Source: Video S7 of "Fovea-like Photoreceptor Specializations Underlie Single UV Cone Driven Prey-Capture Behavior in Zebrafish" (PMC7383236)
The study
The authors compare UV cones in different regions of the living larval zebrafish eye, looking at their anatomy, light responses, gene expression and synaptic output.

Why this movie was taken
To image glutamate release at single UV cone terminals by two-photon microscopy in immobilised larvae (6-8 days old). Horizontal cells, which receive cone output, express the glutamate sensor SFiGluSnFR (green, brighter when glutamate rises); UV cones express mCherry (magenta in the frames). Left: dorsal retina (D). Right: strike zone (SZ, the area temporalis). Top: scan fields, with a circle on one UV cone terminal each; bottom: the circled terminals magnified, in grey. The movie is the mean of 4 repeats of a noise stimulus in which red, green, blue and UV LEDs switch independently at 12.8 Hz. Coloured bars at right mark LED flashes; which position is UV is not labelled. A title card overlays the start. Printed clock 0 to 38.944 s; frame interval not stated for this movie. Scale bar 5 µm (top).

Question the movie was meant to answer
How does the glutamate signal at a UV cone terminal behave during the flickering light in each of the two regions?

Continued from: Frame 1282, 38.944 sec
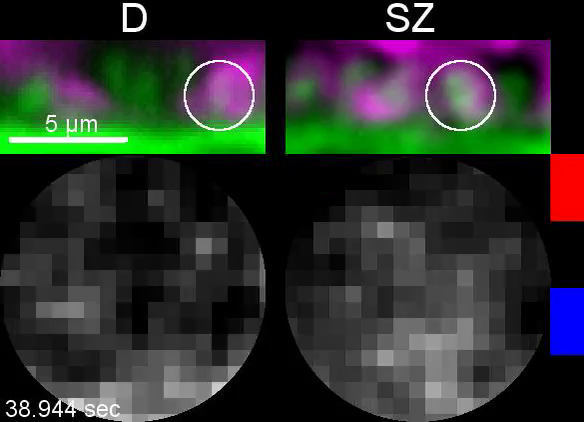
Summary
UV cones release glutamate onto horizontal cell dendrites in their terminals. Release is high while the cone is depolarised and falls when light hyperpolarises it. SFiGluSnFR on the dendrites shows this as brief bursts between quiet periods, from start to end and without a visible decline.

Of the four LEDs, only the lowest-marked one strongly governs release. It is UV by the marking used in the study's calcium movie and by its effect: about 0.1-0.2 s after it comes on, the signal falls at both synapses, and after it goes off the signal rises. Average displayed brightness is about 2.2 times higher after two UV-off samples than after two UV-on samples in the strike zone, and about 2.1 times in dorsal retina. No LED changes the signal instantly, so light leakage is not the cause.

The strike-zone cone gives about 50 strong bursts, for example at 0.544, 0.832, 4.192, 10.432, 20.896 and 37.120 s. The dorsal cone clearly joins about 32 of them, as at 9.472, 17.728, 24.640, 28.480 and 38.176 s, and shows little at others, such as 0.544, 4.192 and 35.392 s.

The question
In both regions glutamate falls after UV flashes and rebounds when UV stops. In the strike zone, bursts fill the terminal core and most drop to half within about 0.1-0.2 s; relief lasting a single sample sometimes suffices (10 of 49 cases, against 3 of 49 dorsally). With three or more UV-off samples both cones nearly always respond (17 of 19 each). The dorsal cone therefore follows the same light but favours longer relief.

The movie cannot establish a regional rule or absolute glutamate levels: it shows one terminal per region, sensor expression differs, and views 0.096 s apart miss some LED switches.

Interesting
1. The dorsal signal tends to lag, as at 9.280-9.472, 19.936-20.032 and 24.544-24.640 s, but leads near 8.224 and 21.856 s. Other work found slightly earlier calcium responses in strike-zone UV cones than in dorsal ones [PMC8318593]. Confidence is moderate, since alignment of separate recordings matters. UV-off steps of graded length in many terminals would test it.

2. Burst size grows with the length of relief from UV but shows almost no relation to how long UV had been on before, and strike-zone release persists through 34.048-34.432 s with UV off. Light timing probably shapes these bursts more than refilling of an emptied vesicle pool. Confidence is moderate; calcium imaged with glutamate would separate them.

3. The third-marked LED, probably blue, weakly lowers the dorsal signal about 0.1 s later but not the strike-zone signal. It may reach UV cones directly, act through horizontal cells, or suppress neighbouring cones. Confidence is low; single-wavelength flashes with feedback blocked would help.

